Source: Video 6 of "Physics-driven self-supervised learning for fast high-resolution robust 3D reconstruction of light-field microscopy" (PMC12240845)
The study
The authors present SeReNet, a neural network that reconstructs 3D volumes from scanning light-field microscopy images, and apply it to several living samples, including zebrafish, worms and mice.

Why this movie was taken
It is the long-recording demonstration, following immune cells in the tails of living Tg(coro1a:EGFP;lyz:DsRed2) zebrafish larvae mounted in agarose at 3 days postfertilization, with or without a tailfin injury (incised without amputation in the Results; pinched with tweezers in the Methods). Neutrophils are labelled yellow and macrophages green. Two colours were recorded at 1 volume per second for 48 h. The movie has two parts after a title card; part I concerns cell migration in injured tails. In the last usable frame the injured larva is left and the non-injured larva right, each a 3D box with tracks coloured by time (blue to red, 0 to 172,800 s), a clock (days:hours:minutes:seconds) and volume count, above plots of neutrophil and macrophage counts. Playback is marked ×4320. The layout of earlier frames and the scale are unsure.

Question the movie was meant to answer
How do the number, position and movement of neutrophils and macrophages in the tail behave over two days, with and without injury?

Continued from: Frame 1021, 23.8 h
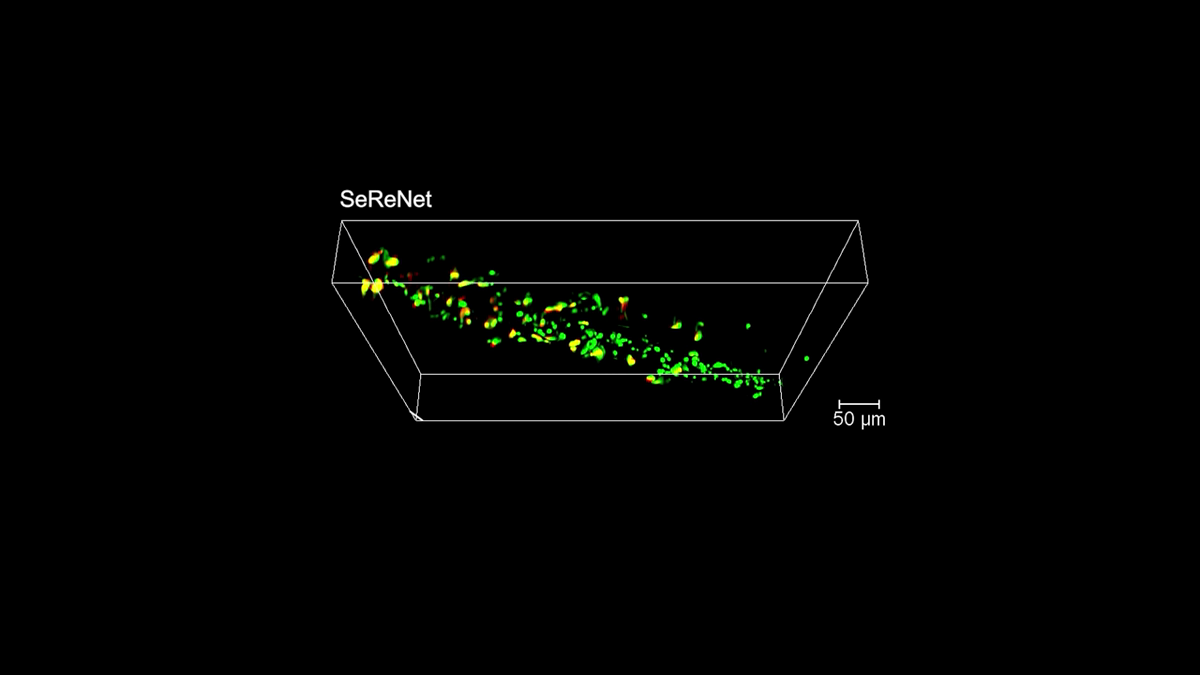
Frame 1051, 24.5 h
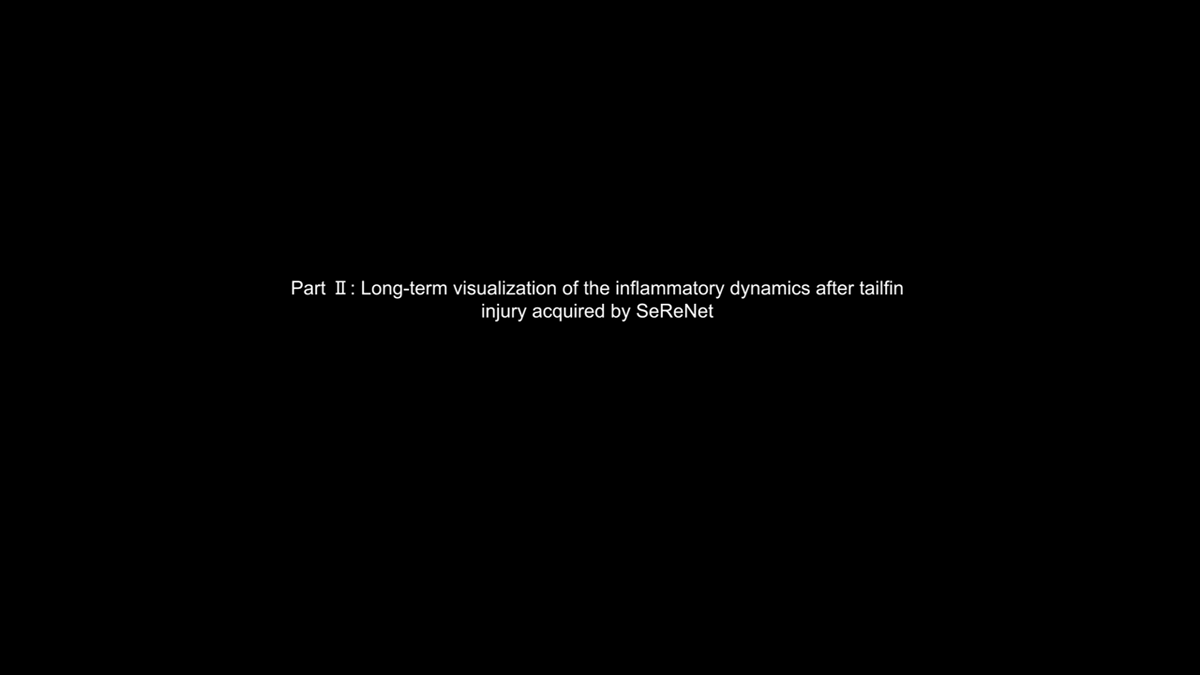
No leukocytes are visible here: the late volume gives way to a title card announcing inflammatory dynamics after tailfin injury, so this interval adds no biological time and no evidence of migration or resolution.

What part I leaves open is whether late occupation of the presumed fin region is a response to the wound or normal dispersal in a growing larva. If injury drives it, neutrophil numbers near the wound should rise early, above the uninjured level, and macrophages should rise or persist later, as in other larval work. A fall in neutrophils alone would not show how inflammation resolves, because death, reverse migration and departure from the field all lower a count; tracks leading away from the wound would favour reverse migration. A similar slow rise in both larvae would instead point to developmental expansion, newly switched-on DsRed2 or mounting stress.

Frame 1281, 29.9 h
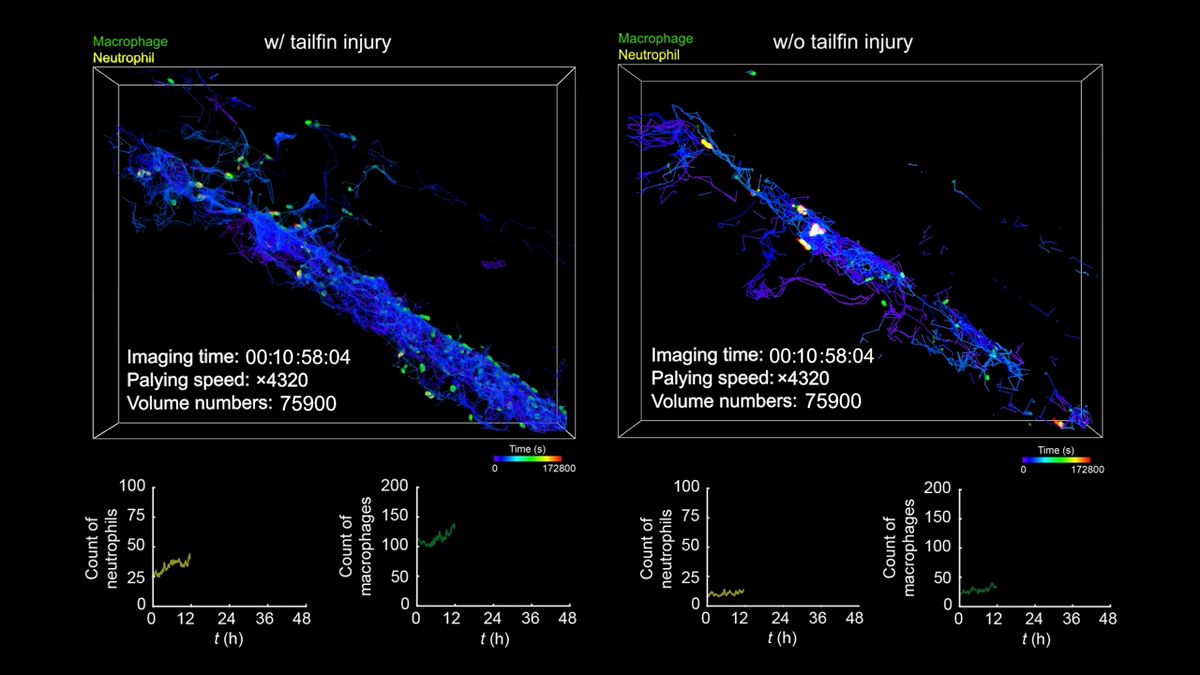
The injured tail gains leukocytes over the first 11 h on the movie's clock, neutrophils before macrophages. Its neutrophil count stays near 27 for about 2 h, climbs to about 37 by 6 h, holds until about 10 h and ends near 40. Macrophages dip from about 107 to 103 at 3–4 h, then climb from about 5 h to roughly 130. Neutrophils shift from the band's end to the fin-ward tip by 7–9 h, and from about 8 h tracks fan into the tissue beside it. The shift fits recruitment, probably by wound signals and chemokines; the rising totals also need cells entering the field or newly made.

The uninjured larva stays near 10–13 neutrophils, several of them in a mid-band cluster from the first hour, but its macrophages drift from about 25 to 35 and a neutrophil reaches the tip within the first hour. Roaming alone is therefore not injury-specific. The injured larva also starts with far more of both types, whether from earlier wounding, animal variation or field of view, so one pair cannot settle causation. Tracks accumulate and look heavier in the uninjured larva, whose 25-min view is out of sequence, so track density does not compare speeds.

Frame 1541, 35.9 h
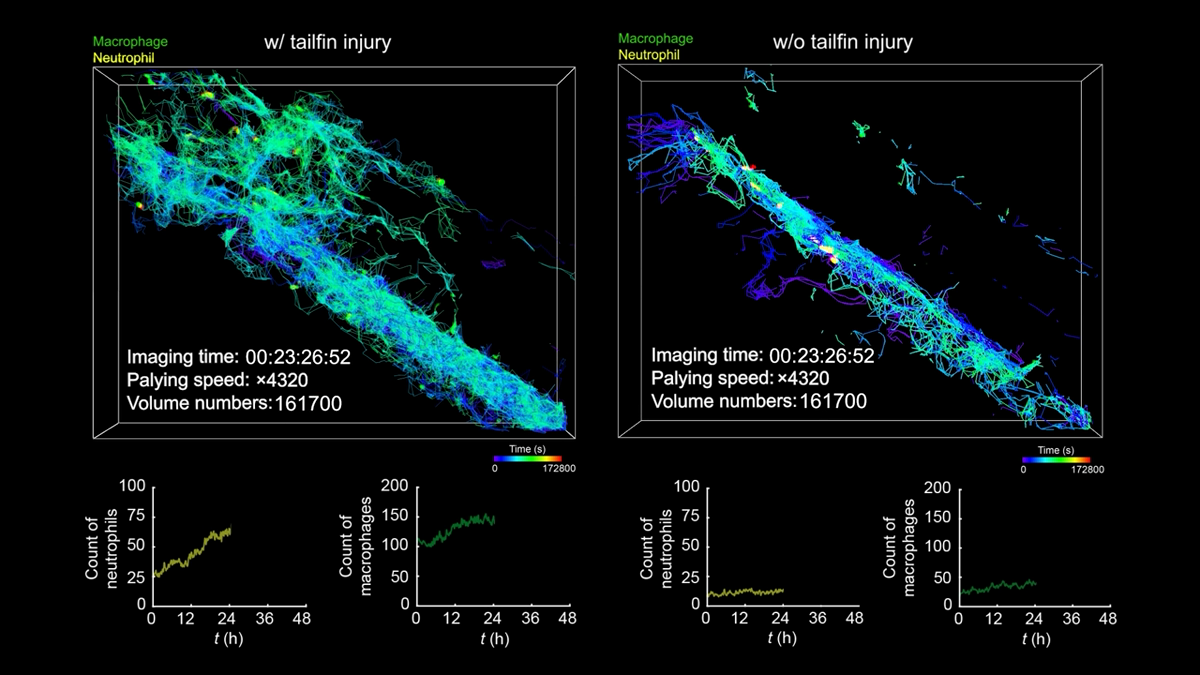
The injured tail's inflammatory response intensifies rather than resolving between 11 and 23.4 h on the movie's clock. Neutrophils rise from about 40 to just over 60, mostly before 18 h, while macrophages climb from about 130 to 140 by 14 h and then flatten near 145. A second, larger neutrophil gain therefore follows the macrophage rise, so neutrophil supply continues after the early neutrophil-then-macrophage sequence instead of ending with it.

Leukocytes also enlarge the fin-ward territory first entered before 11 h: both types crawl through the tissue beside that end, their branching tracks become a dense network, and by about 20 h some tracks follow the fin-ward part of the margin opposite the band. That suggests repeated local searching by many cells, probably sustained by wound signals. Entry from elsewhere, increased granulopoiesis or EGFP-only precursors switching on lyz could each raise the neutrophil count.

The uninjured larva's neutrophils rise only to about 13, their mid-band cluster stretching out along the band after about 12 h, and most tracks stay in the band. Its macrophages reach about 40 from a small start, a proportional rise no smaller than the injured larva's, so neutrophils give the clearer injury-associated contrast, still from one pair.

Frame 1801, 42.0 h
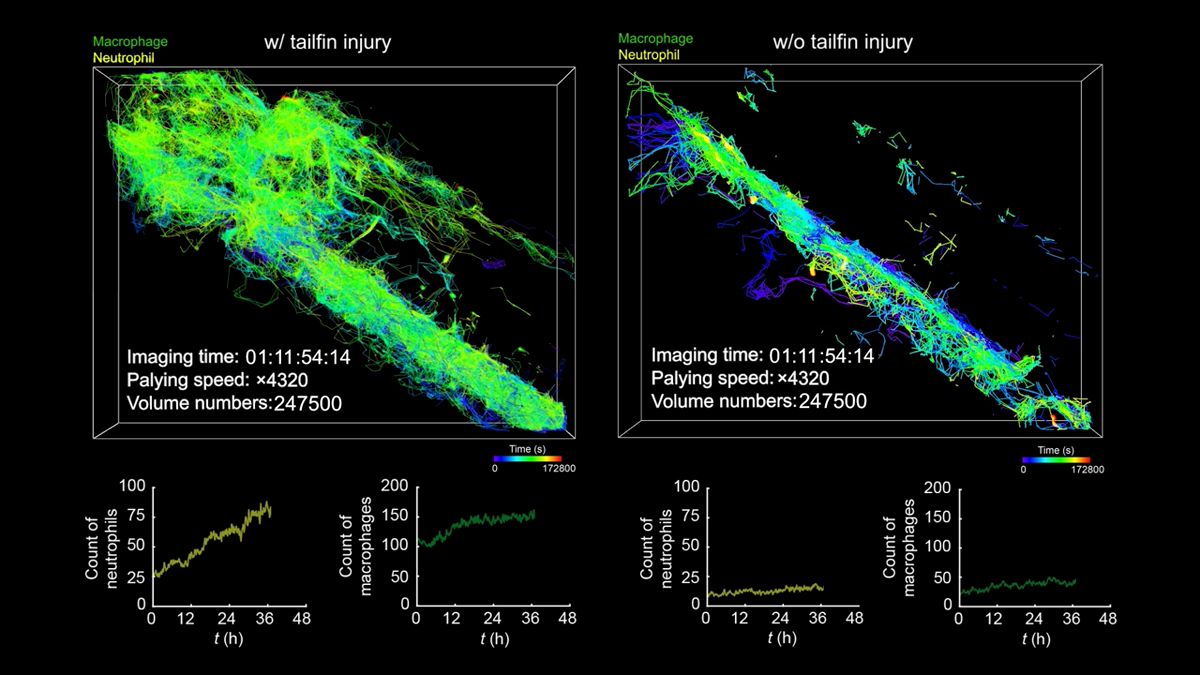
The injured tail's response becomes increasingly neutrophil-driven between 23.4 and 35.9 h on the movie's clock, with no sign of resolution. Neutrophils hold in the low-to-mid 60s until about 28 h, then climb to around 80, while macrophages stay near 145–155. Precursors switching on lyz would move cells from one count to the other, so the rising total requires added cells, probably from granulopoiesis or from elsewhere in the larva. After larval tail transection neutrophils usually peak near 6 h and are falling by 24 h, though slowly (PMC7604347); persistent damage, infection or imaging stress could sustain them here.

Fresh tracks refill the fin-ward network and the band. From about 25 h, long, fairly straight tracks also run along the margin opposite the band as far as the field's edge, and they thicken afterwards. What looks like a single leukocyte shuttles there for about 3 h, reversing over tens of micrometres before moving fin-ward by 27.5 h, so the route carries reversible searching and not only one-way flow. If the band is caudal haematopoietic tissue this margin is dorsal, where wound-responding macrophages can crawl along a dorsal vessel (PMC7604347); no vessel is labelled here.

The uninjured larva's neutrophils edge up to about 15 and its macrophages touch 47 near 29 h before returning to about 40, with new roaming beside mid-band after about 33 h.

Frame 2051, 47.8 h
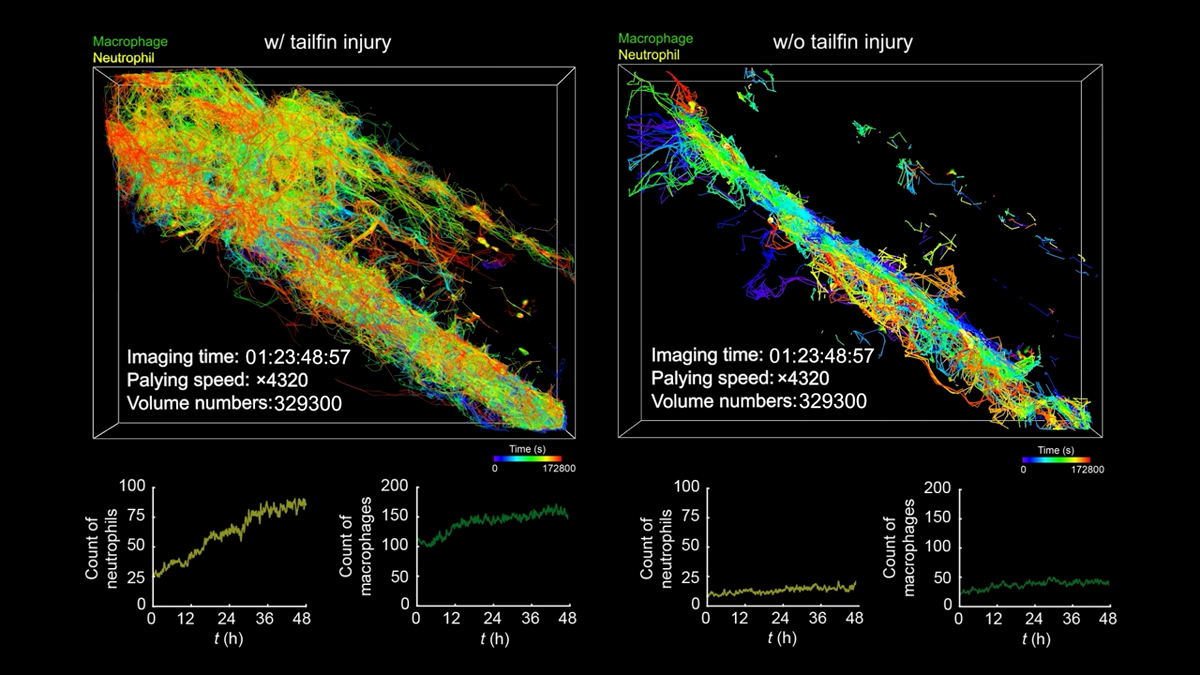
The injured tail's response approaches a plateau between 35.9 and 47.8 h on the movie's clock but does not resolve. Neutrophils edge from about 80 to the mid-80s, so entry and production probably now nearly balance death and departure. Macrophages reach about 160 near 43 h and then ease to about 150, a dip barely beyond the count's flicker.

Leukocytes keep crawling: the newest tracks thicken along the fin-ward edge and through the band, and in the last two hours some cross the tissue between band and opposite margin, where small groups of neutrophils appear. This suggests exchange between wound and reservoir, but the accumulated tracks do not show net direction, so reverse migration remains a guess.

The uninjured larva ends near 17 neutrophils and 40 macrophages, its late roaming mostly beside the band. Its macrophages rose proportionally at least as much as the injured larva's; the roughly threefold neutrophil rise is the clearer injury-associated difference, still from one pair.

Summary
Neutrophils and macrophages defend the larval tail. They appear to be held largely in a band consistent with caudal haematopoietic tissue and crawl out to search surrounding tissue; in other larvae, wound signals and chemokines guide them.

On the movie's clock, the injured larva began with most leukocytes in the band. Neutrophils near the fin-ward end roughly tripled between 4 and 9 h; macrophages beyond the band roughly tripled between 10 and 15 h, without emptying the band. Neutrophil number in the field rose from about 27 to 37 by 6 h, paused, passed 60 by 23 h, reached about 80 by 36 h and then nearly levelled in the mid-80s. Macrophages rose from about 107 to 140 by 14 h and flattened near 145–160. Leukocytes were still crawling at 47.8 h, so inflammation was sustained rather than resolved.

The uninjured larva's leukocytes stayed mostly along the band, with neutrophils rising from about 10 to 17 and macrophages from 25 to 40. Supply and entry probably exceeded death and departure after injury, but the movie does not show the source of added cells.

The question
The movie answers partly. The 29.9–47.8 h frames, with paired counts and tracks, show that the injured tail gained about 58 neutrophils against about 7 without injury, and that its leukocytes occupied a broad fin-ward region. The macrophage difference is weaker: the injured larva gained more cells, but the proportional rise was at least as large without injury. The 1.7–12.1 h frames show neutrophils redistributing before macrophages, without a control.

One larva per condition, unequal starting counts and no drawn wound limit causal claims. Accumulated tracks do not show net direction, partly reflect cell number and look heavier in the uninjured larva, so speed, reverse migration and individual residence times remain unanswered.

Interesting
Neutrophils in the injured larva rise from roughly a quarter to over half the macrophage number. After tail transection they usually peak near 6 h and then decline slowly (PMC7604347), whereas notochord infection can keep them rising for 48 h (PMC4073276). Persistent damage, infection, light stress or expanded granulopoiesis could act here. I am fairly sure of the trend, unsure of the cause. Test with replicate larvae, reduced light, bacterial counts, and photoconverted or EdU-labelled neutrophils.

Injured-larva leukocytes leave long, fairly straight tracks along the margin opposite the band, reaching the field's edge from about 25 h and thickening to the end; the uninjured larva has only scattered short tracks there. One cell apparently shuttled along it for about 3 h before moving fin-ward. It could be a dorsal vessel crawled along from outside, as macrophages do after tail transection (PMC7604347), or a tissue boundary. The tracks are clear; the route's identity is a guess. Test with a vascular reporter and photoconversion at the wound.

The uninjured larva holds a bright mid-band neutrophil cluster from the first hour to about 12 h; it then stretches along the band, and later roaming spreads beside it. The cluster could be a maturation or retention niche, or cells sharing a local cue; later tracks also hide cells, so confidence is low. Test with more uninjured larvae, niche reporters and Cxcr4 inhibition.

